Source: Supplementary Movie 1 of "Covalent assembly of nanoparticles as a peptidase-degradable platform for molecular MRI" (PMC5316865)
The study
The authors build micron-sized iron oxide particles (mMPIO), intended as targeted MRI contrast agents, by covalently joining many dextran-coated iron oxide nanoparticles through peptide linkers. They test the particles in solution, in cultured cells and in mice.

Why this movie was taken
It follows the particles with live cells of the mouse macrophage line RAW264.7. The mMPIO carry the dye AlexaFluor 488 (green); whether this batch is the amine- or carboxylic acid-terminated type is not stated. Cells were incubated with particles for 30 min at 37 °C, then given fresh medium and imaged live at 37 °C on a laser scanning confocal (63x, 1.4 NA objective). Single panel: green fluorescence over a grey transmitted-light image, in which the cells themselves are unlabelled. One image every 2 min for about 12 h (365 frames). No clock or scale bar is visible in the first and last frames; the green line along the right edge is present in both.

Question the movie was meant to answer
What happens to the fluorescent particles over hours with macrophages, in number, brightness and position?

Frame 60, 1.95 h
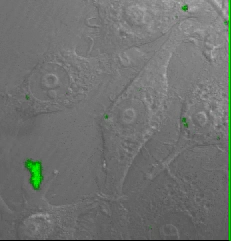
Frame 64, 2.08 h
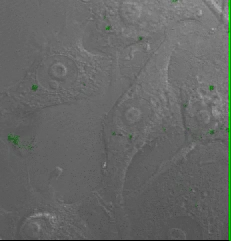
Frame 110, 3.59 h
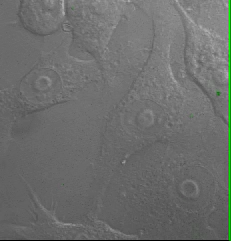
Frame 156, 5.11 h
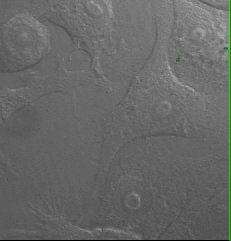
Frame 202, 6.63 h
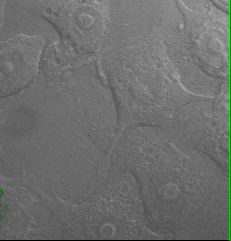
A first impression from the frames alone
Drifting mMPIO aggregates become more frequent as cell-associated mMPIO thin out. In the frames and notes, drifting bright masses appear at 1.85-2.08 h, around 5.34-5.51 h, and then repeatedly from about 8.24 to 10.91 h, while spots on cells fall. Fresh medium was given before imaging, so a dwindling leftover would be expected to give fewer masses, not more. Inference: some late aggregates may be particles that cells shed, by exocytosis of phagolysosomes, loss from the surface or death outside the field, or particles released from the dish. If cells are the source, part of the fall in number is export rather than breakdown. The notes were not a uniform census, and one mass may have been counted more than once.

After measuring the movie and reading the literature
Drifting particle clumps persist; no proven late increase
Eight bright clump events pass the macrophages during this movie, three in the first half and five in the second, which is no reliable rise; where the clumps come from cannot be seen, and the simplest guess is particles that were never eaten, which the paper itself says stay bright.

What could not be tested comes first. There is one field, no cell-free dish, no medium samples and no exocytosis block, so the origin of the clumps is unknown. The only trend test possible, a full count, came out against a rise.

Macrophages here carry small green spots that dwindle over hours, from about 8,000 units per frame to 68, with a rebound at 7-8 h from a bright mass at the left edge. Larger green clumps also pass through. The first reader thought these became commoner and suggested that cells might shed them.

The clumps are real. Searching all 365 frames gave eight events: f57-64, f84, f163-168, f251-252, f277-279, f291-300, f311-313 and f332. Five of the six multi-frame events end further left.

The increase is not established. Three of eight events fall in the first half and five in the second (p=0.36). Other counting rules give p of 0.23 to 0.69. Clump frames number 14 early and 12 late, and summed clump brightness is 3.5 times greater early, mostly from one clump. Against this, most counts lean late, and five of eight events fall after 8.24 h (p=0.07; 0.03-0.18 by other rules), though that window was picked after looking. Eight events cannot exclude a modest rise.

Release from a cell was seen in none of the eight. In seven of seven tested events the clump outshone all visible cell signal of the preceding frames, by over twentyfold at f291-300 but only 1.3-fold at f332 and about threefold at f277 and f311. Cell green was low in three of seven onsets and high in four. Shedding by the cells in view is thus very unlikely for the bright clumps and merely unsupported for the small ones. Cells outside the field remain possible: a loaded one sits at the left edge at f199-231.

The simplest account, by inference, is un-eaten particles left in the dish and wandering through focus. The paper already says that non-phagocytosed particles stay bright at 12 h (Supplementary Fig. 23) and that D-peptide particles pass cells untouched (Supplementary Fig. 29). RAW264.7 cells can export nanotubes, and quantum dots only to a limited extent, so the caution about loss versus breakdown is known too. What is left as new is only the count.

One side point may help re-users. Six of the twelve panels of Supplementary Fig. 22, matched by eye, run at about 20-21 frames per labelled hour; '12h' is about f231-235. Either the labels or the 2 min interval is off, and the late clumps fall after the last panel.

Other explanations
1. Shedding by macrophages outside the field, including death or detachment of loaded cells: about 13%. For: a cell at the left edge bears a mass of up to 16,900 units and stippled green at f199-231, and the mass leaves view about 20 frames before f251. Against: it stays put; no release is seen; most later masses drift toward the left edge, not away from it. Untested.
2. Exocytosis by cells in view: about 5%. For: 3 of 7 onsets coincide with low cell green; f332 and f311-313 are small enough to be near the cell budget. Against: 4 of 7 onsets show no dip; bright masses far exceed the budget; no expulsion is seen in any of 8 events.
3. Late clumping of dispersed or partly degraded material: about 5%. Against: the largest clump is the earliest.
4. Fluorescent debris not made of mMPIO: about 6%; no second channel or iron signal to test it.
5. Imaging artefact: about 1%; masses move, defocus and persist over frames in most events.
Separate question, rate: a real rise is neither shown (5 of 8 late, p=0.36) nor excluded; power with 8 events is low.

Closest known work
PMC5316865 (source; opened): nearest. Already states that un-eaten particles remain bright and that D-peptide particles pass cells untouched. Left over here: only a count of free masses in Movie 1, with no significant trend.
PMC5431871 (passages read): RAW264.7 in fresh medium release carbon nanotubes, supernatant up and cells down over 36 h. Same cell line and export idea; different, dispersed particle and direct medium measurements.
PMC12348891 (passages read): RAW264.7 excrete quantum dots to a limited extent; division dilutes content. Same caveat on loss, different particle.
PMC3012653 (passages read): models sedimentation and diffusion of iron oxide agglomerates in culture; says nothing on late reappearance.
PMC3430864 (opening only in search; not opened): non-lytic expulsion of Candida seen live; no such event here.

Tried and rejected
Counting each frame with a mass as an event: rejected, as one mass is seen in up to 8 frames. A 40 px area threshold picks up clustered cell spots (53 in the first hour), so it is no census of free masses; replaced by transient search plus viewing. The window from 8.24 h: reported but not relied on, since it was chosen after seeing the data. The f204-231 edge mass as free: rejected, it sits still by a cell for about 50 min; including it does not change the result (4 v 6). An earlier draft said cell green does not drop when masses appear; a check shows it is low in 3 of 7 onsets, so that claim is withdrawn. MRI movie: no test.

